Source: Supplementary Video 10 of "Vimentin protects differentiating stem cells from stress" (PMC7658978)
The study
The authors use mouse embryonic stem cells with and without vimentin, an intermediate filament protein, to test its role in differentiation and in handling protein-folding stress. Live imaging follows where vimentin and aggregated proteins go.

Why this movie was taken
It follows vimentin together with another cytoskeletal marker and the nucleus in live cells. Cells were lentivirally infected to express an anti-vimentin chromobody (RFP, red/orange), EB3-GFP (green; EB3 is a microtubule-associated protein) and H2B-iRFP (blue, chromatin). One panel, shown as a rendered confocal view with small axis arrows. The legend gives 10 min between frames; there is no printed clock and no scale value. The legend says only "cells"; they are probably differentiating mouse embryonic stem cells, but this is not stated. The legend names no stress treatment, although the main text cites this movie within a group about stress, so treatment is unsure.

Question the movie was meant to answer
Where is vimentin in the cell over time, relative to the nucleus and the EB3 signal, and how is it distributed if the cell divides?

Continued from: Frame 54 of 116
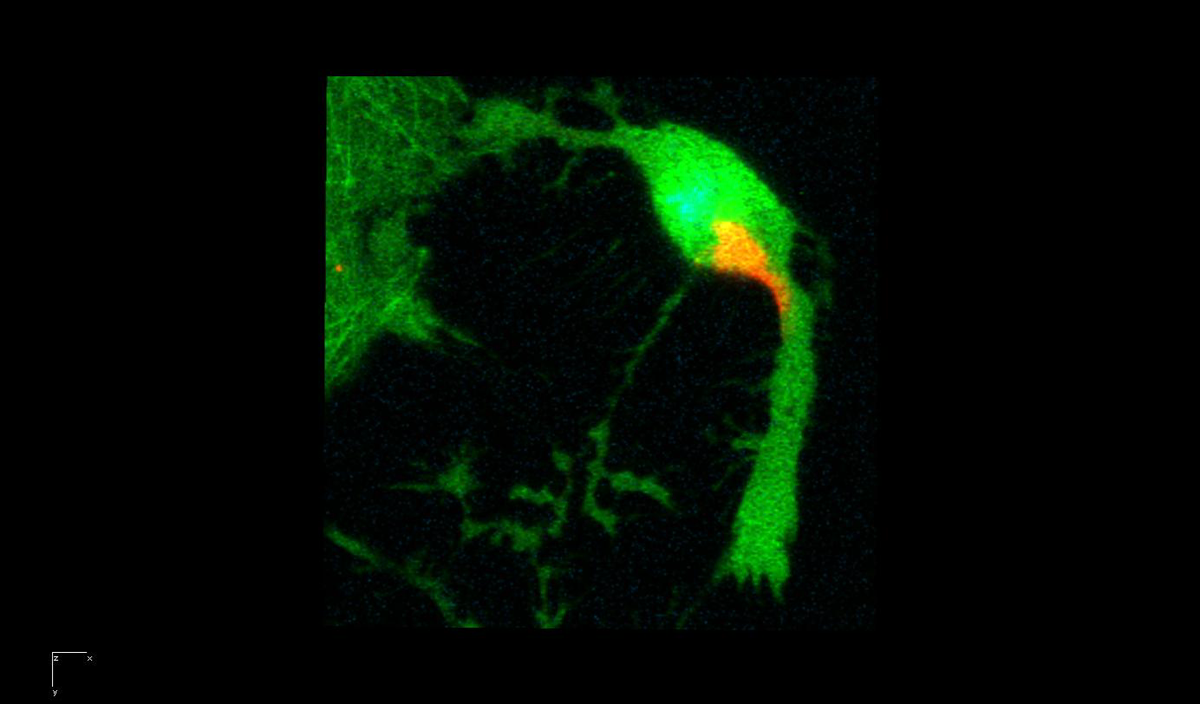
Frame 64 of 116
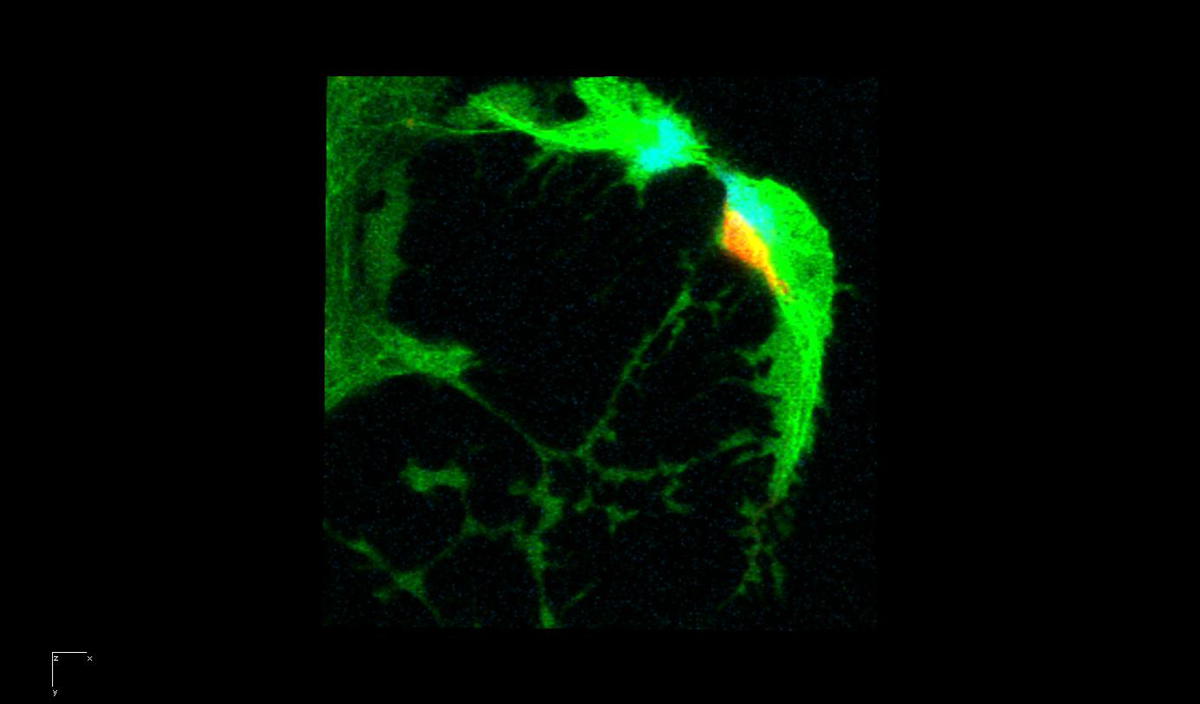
The main cell divides, and the daughter on the lower-arm side inherits nearly all the detectable vimentin. For about 80 minutes the cell stays rounded. H2B first breaks into patches with small pieces apart, then gathers for 10 to 20 minutes into a bar lying across the direction of the vimentin body, so a brief metaphase plate probably forms with the body toward one pole. About 20 minutes later two H2B masses appear within one 10-minute step, with a small chromatin clump between them, probably a lagging chromosome. Ten minutes after that only a narrow neck joins the two cell bodies; abscission is not shown.

Separation comes about 170 minutes after entry. Two body-carrying cells in another movie of this study, without EB3-GFP, took 40 to 50 minutes, so a vimentin body alone does not readily explain the delay.

The body stays intact against the lower daughter's chromatin. Its place at one side of the plate probably decided the inheritance, as for aggresomes held at one spindle pole in other cells (PMC1750924). Sharing is unequal rather than absolute: a faint vimentin strand in the other arm goes with the upper daughter, and another runs down the lower arm.

EB3-lined fibres return as both daughters re-spread along the old arms. The lower H2B tapers to the neck, so a chromatin bridge is possible but unresolved.

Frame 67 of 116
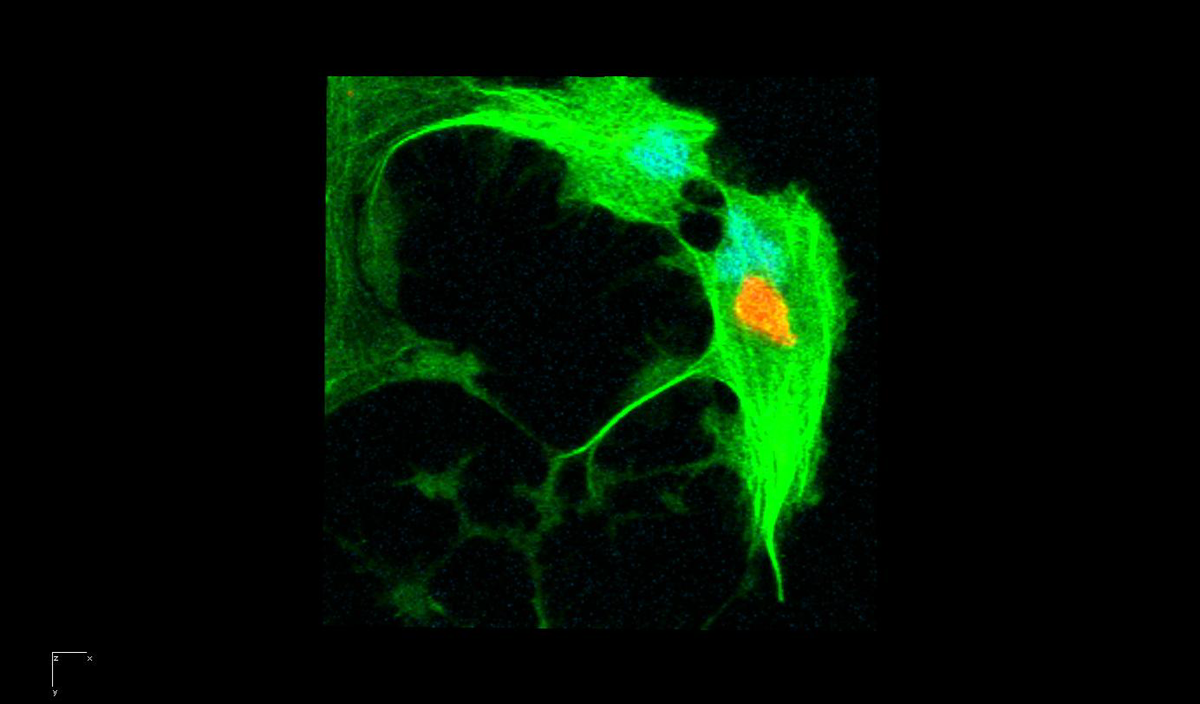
Both daughters are leaving mitosis and rebuilding interphase architecture, and the lower one still holds nearly all the detectable vimentin. H2B grows broader and dimmer in each daughter, consistent with decondensing chromatin. The lower nucleus remains drawn to a point toward its sister, so a chromatin bridge is still possible.

EB3-coated microtubules regrow quickly along retained attachments. Within 10 minutes a smooth fibre lines the ragged lower-left tether, which then thickens, while other bundles extend along the two old arms. The retraction fibres therefore probably act as tracks for re-spreading. The lower daughter widens most in the last 10 minutes, and the sisters form new contacts around two small gaps beside their thin connection, which is not seen to break.

The vimentin body moves away from the division site with the nucleus, remaining against its far side. Its tail shortens and packs into a compact mass instead of spreading along the new microtubules. Regrown microtubules are thus not enough, over 30 minutes, to restore an extended vimentin network. In the upper daughter, the faint inherited vimentin strand draws in beside the nucleus as a short, thin line.

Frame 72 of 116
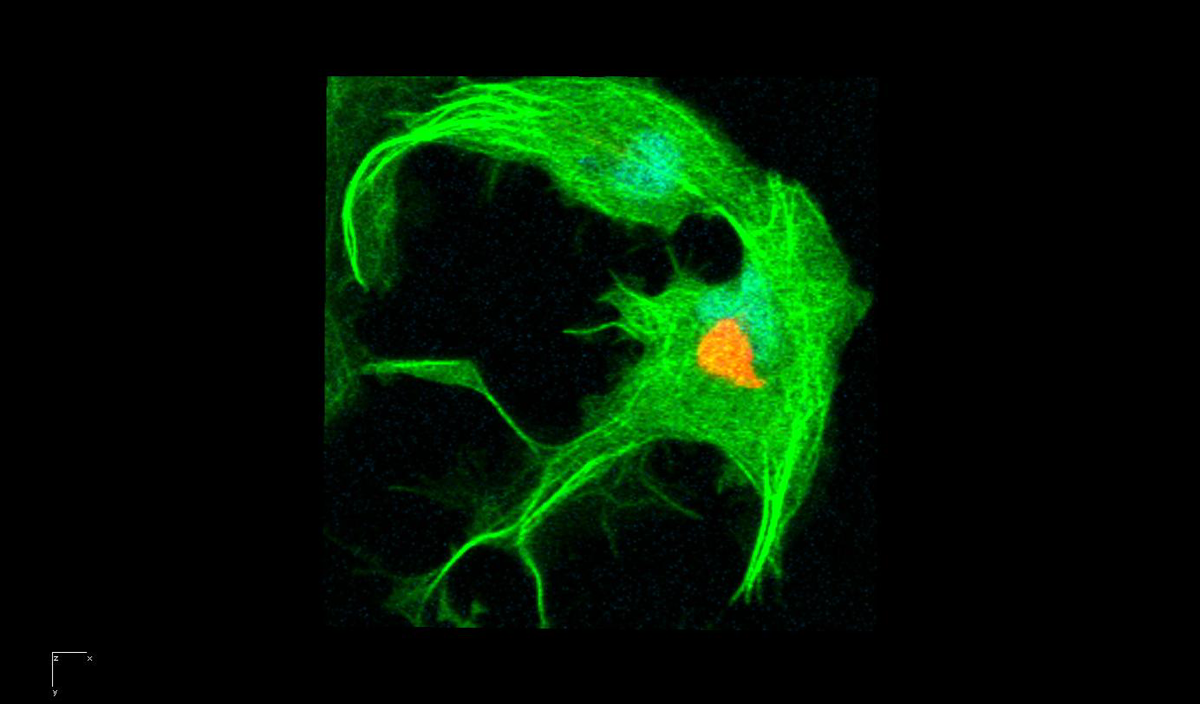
Both daughters keep spreading, and the lower one switches from a narrow, elongated form to a broad one. The taut microtubule bundle along its inner edge gives way within one 10-minute step, about 20 minutes in. Curved, microtubule-filled protrusions appear there while a broad sheet grows over the lower-left tether. EB3-lined fibres then reach its far branches as the dense bundle in the lower arm thins, so growth is probably shifting toward new adhesions. This supports the old retraction fibres acting as tracks.

The sisters' contact widens along their outer side. Their boundary is unresolved, so re-adhesion and incomplete abscission both remain possible. A faint H2B spot beside the upper nucleus could be a micronucleus, but this is tentative.

The lower nucleus moulds around the vimentin body, becoming lobed and extending along its side, so their tight packing returns after mitosis. The body rounds slightly and keeps its short tail. Over 50 more minutes of microtubule regrowth, no extended vimentin network appears in either daughter; the upper one's vimentin stays a short, faint bar at its nucleus.

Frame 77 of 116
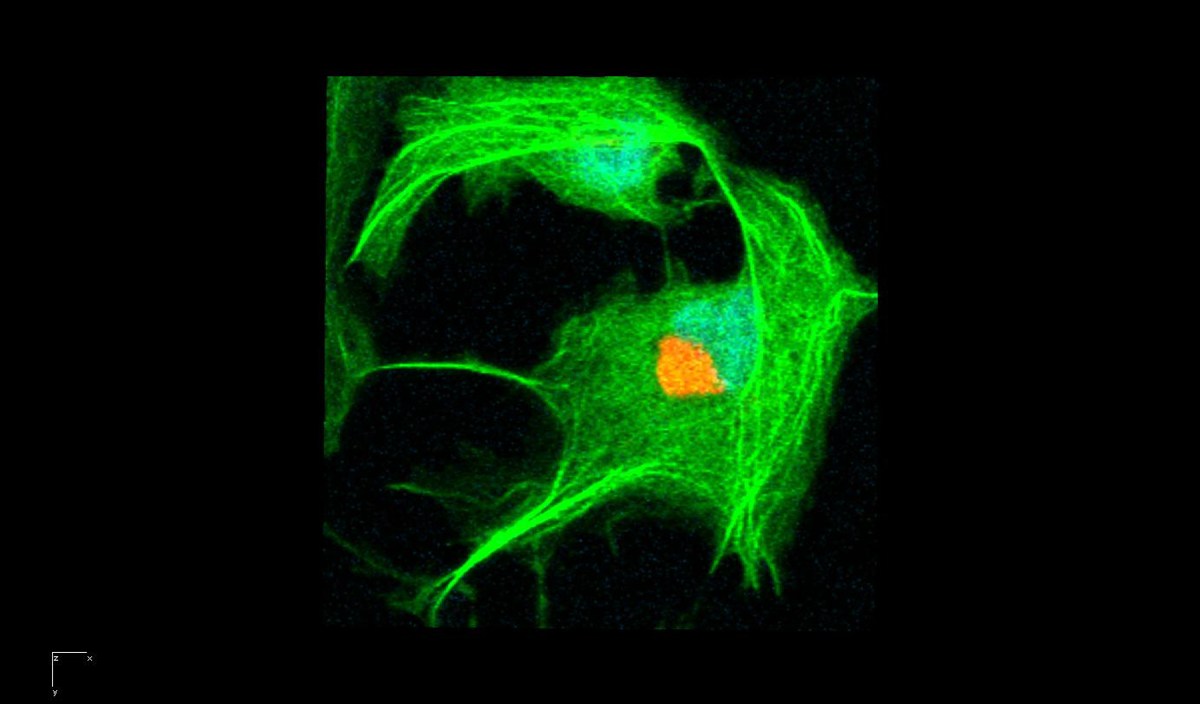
The lower daughter continues re-spreading while its link to its sister narrows. Its microtubule-filled protrusions curl around a small gap by 30 minutes; the sheet closes it by 40 and smooths into a broad lamella, probably driven by actin. The advancing edge straightens the left tether, while microtubules bundle along the lower-left arm.

The vimentin body and nucleus shift together into this new territory, showing their coupling survives reshaping. The nucleus broadens around the body, with its other side flush against a taut microtubule bundle. The tail packs almost completely into the body, and still no extended network appears.

The upper daughter's vimentin strand brightens into a clear short bar, and H2B is missing along it from about 10 minutes on, leaving a C-shaped nucleus. The strand therefore probably indents this nucleus, as the large body does in the sister.

The sisters' outer contact, which I described as widening, now recedes to a narrow neck crossed by a continuous EB3-lined bundle, so abscission remains unshown. The lower nucleus's point largely recedes, making a persistent chromatin bridge less likely. The possible micronucleus is no longer distinct from the upper nucleus.

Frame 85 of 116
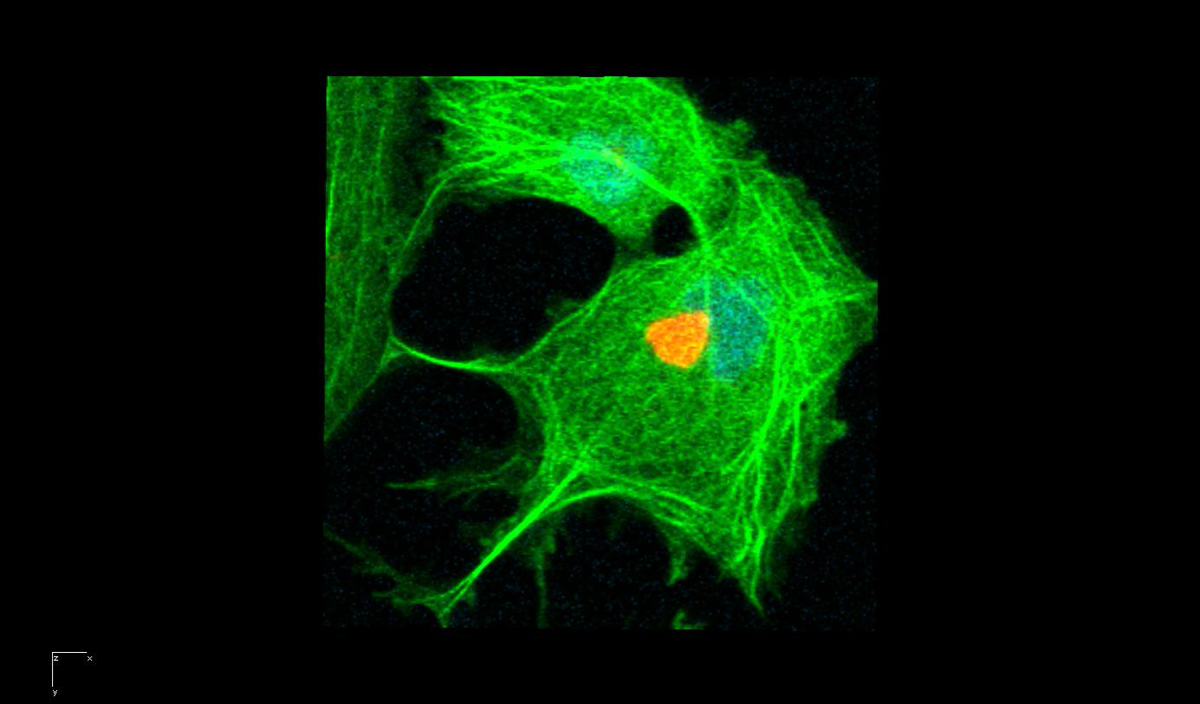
The sisters reconnect and broaden their shared contact while the lower nucleus and the vimentin body turn around each other again. The inner strand between the cells thickens within 30 minutes into a bridge that closes off a small gap, which then shrinks, mostly in the last 30 minutes. Cytoplasm also fills the notch at the outer neck, probably by actin-driven spreading, and the dense bundles there loosen into finer arrays. Re-adhesion is likely, but abscission remains unresolved.

The lower nucleus broadens across the line of the taut microtubule bundle to its outer side by 40 to 80 minutes, while the vimentin body stays on the inner side, still touching it. That bundle was therefore not a fixed wall against the nucleus. In the last 20 minutes the body itself slides along the nuclear edge toward the sister, so after mitosis it is not simply a fixed pivot.

The body becomes wedge-shaped, and about 200 minutes after division no extended network is visible, although a few faint strands begin to show beside the lower nucleus. The upper daughter's vimentin bar shortens into a compact cluster in the notch of its nucleus, so this daughter did receive a small share.

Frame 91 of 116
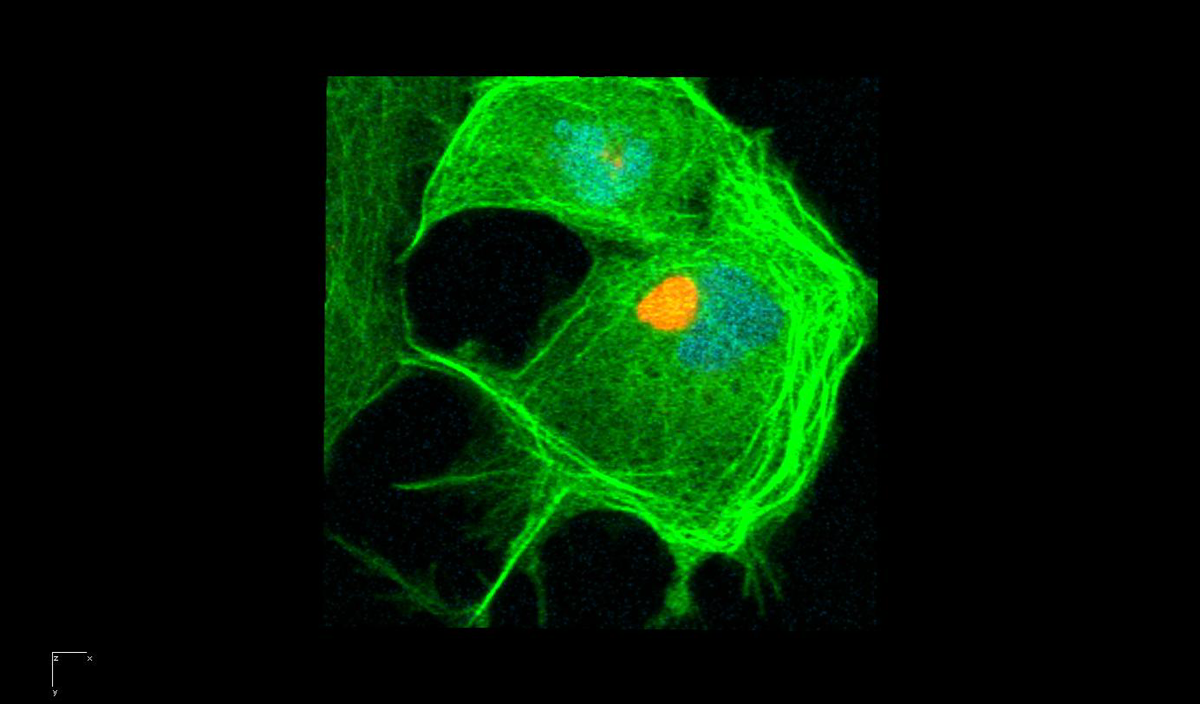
The lower daughter clears microtubule bundles from its centre and gathers them around its edge, restoring the encircling layout its mother had before mitosis. Outer bundles thicken mainly from 30 minutes on, as the pointed lower arm retracts to short stubs and the margin smooths. Retrograde actin flow probably sweeps and bends the fibres there. The upper daughter makes a similar switch in the last 10 minutes.

The fibre bundle crossing the lower nucleus thins and disappears by about 50 minutes. The nucleus, cleft along that line at 30 minutes, then looks fuller, so the bundle was probably pressing into it. The vimentin body slides along the nuclear edge toward the sister, by about a third of a nuclear diameter, while the nucleus itself hardly moves, so here the body does the pivoting. The body rounds up.

Faint vimentin strands now fan out near the lower nucleus, and vimentin signal outside the body grows by about 1.7-fold over the hour. This is an early sign that some vimentin is being released from the body or newly assembled around it. The upper daughter's vimentin cluster remains after the overlapping EB3 bundle clears, which excludes bleed-through. The gap between sisters nearly seals by 30 minutes, consistent with re-adhesion.

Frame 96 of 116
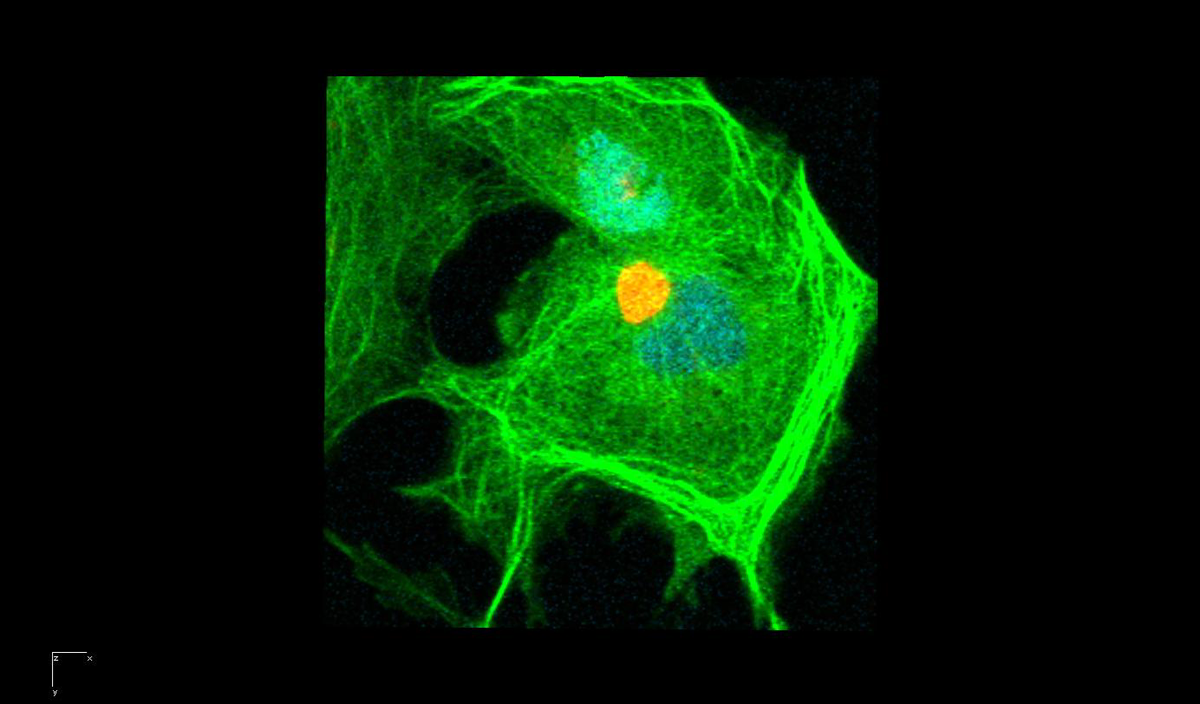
The lower daughter gathers its encircling microtubules into tighter edge cables and pushes new margin outward. Its outer bundles compact into a straight cable meeting the lower one at a corner, where a microtubule-filled arm re-extends by 30 minutes; this is probably a renewed adhesion site. A small protrusion enters the inner gap within 10 to 20 minutes and broadens, probably through actin growth. The shared outer bundles fray toward the sister. The upper daughter's inner edge bundle survives until 40 minutes, then gives way to fibres fanning toward the left neighbour, so its encircling layout was brief.

The vimentin body and lower nucleus shift inward together, the nucleus pivoting modestly beneath it. The body stays compact, but about 320 minutes after division a faint vimentin mesh extends from near it past the lower nucleus, about 1.4 times as much as 50 minutes earlier. It stays near the nucleus and does not follow the EB3-lined edge cables.

The upper daughter's vimentin cluster travels with its nucleus as it elongates and moves toward the sister. It sits in a notch where H2B is absent, which favours a deposit indenting the nucleus over chromobody inside it.

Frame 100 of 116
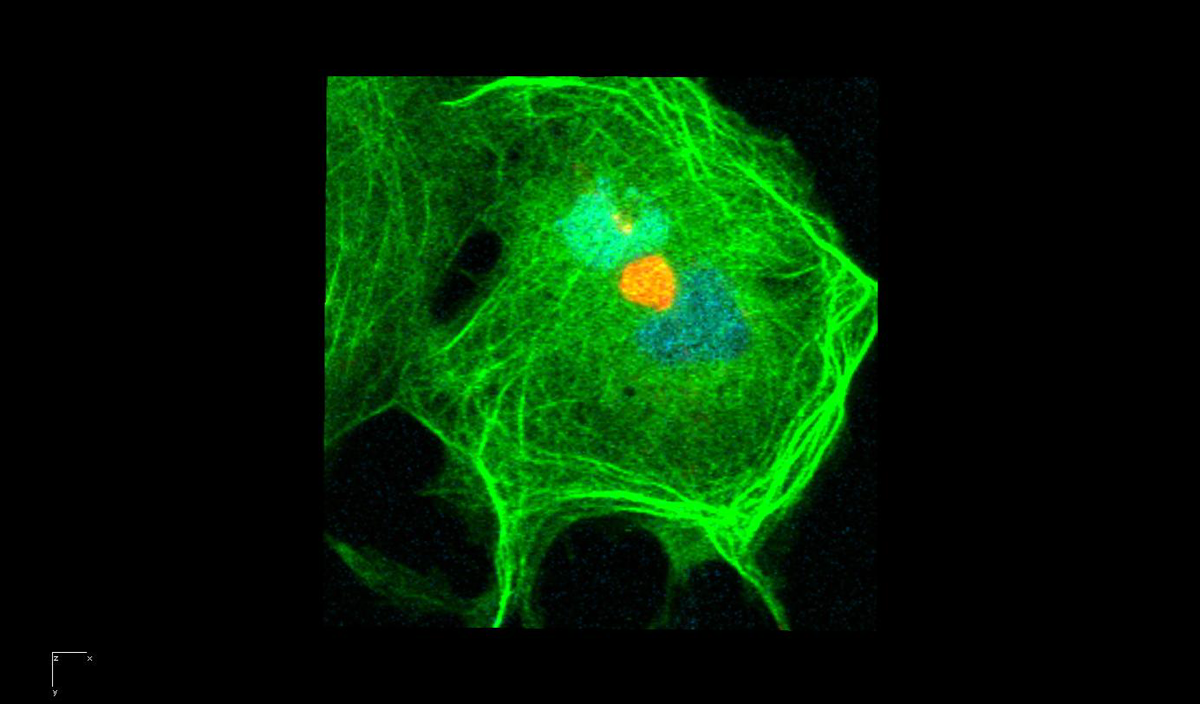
The lower daughter and its surroundings steadily close the inner gap, leaving a small oval. A broad front advances toward the left neighbour, probably by actin-driven spreading. EB3-lined bundles first follow that front, then fan out by 40 minutes, while the tight lower cable splays into separate strands from about 20 minutes. The outer notch between the sisters also fills.

The upper nucleus moves toward its sister and reaches the vimentin body by 30 to 40 minutes, leaving the body between the two nuclei. The body tilts and becomes angular but stays compact. Fine vimentin strands now trace part of the lower nucleus's rim and a mesh below it, so a sparse network is growing around the nucleus about 360 minutes after division. The upper nucleus's vimentin cluster remains in its notch and now lies close to the large body.

No boundary separates the sisters as their nuclei converge. Because their thin link was never seen to break, failed cytokinesis, giving one binucleate cell, is now a serious alternative to the re-adhesion I favoured; fusion is also possible. Without a membrane marker, the earlier claim of vimentin inheritance by one daughter must remain provisional.

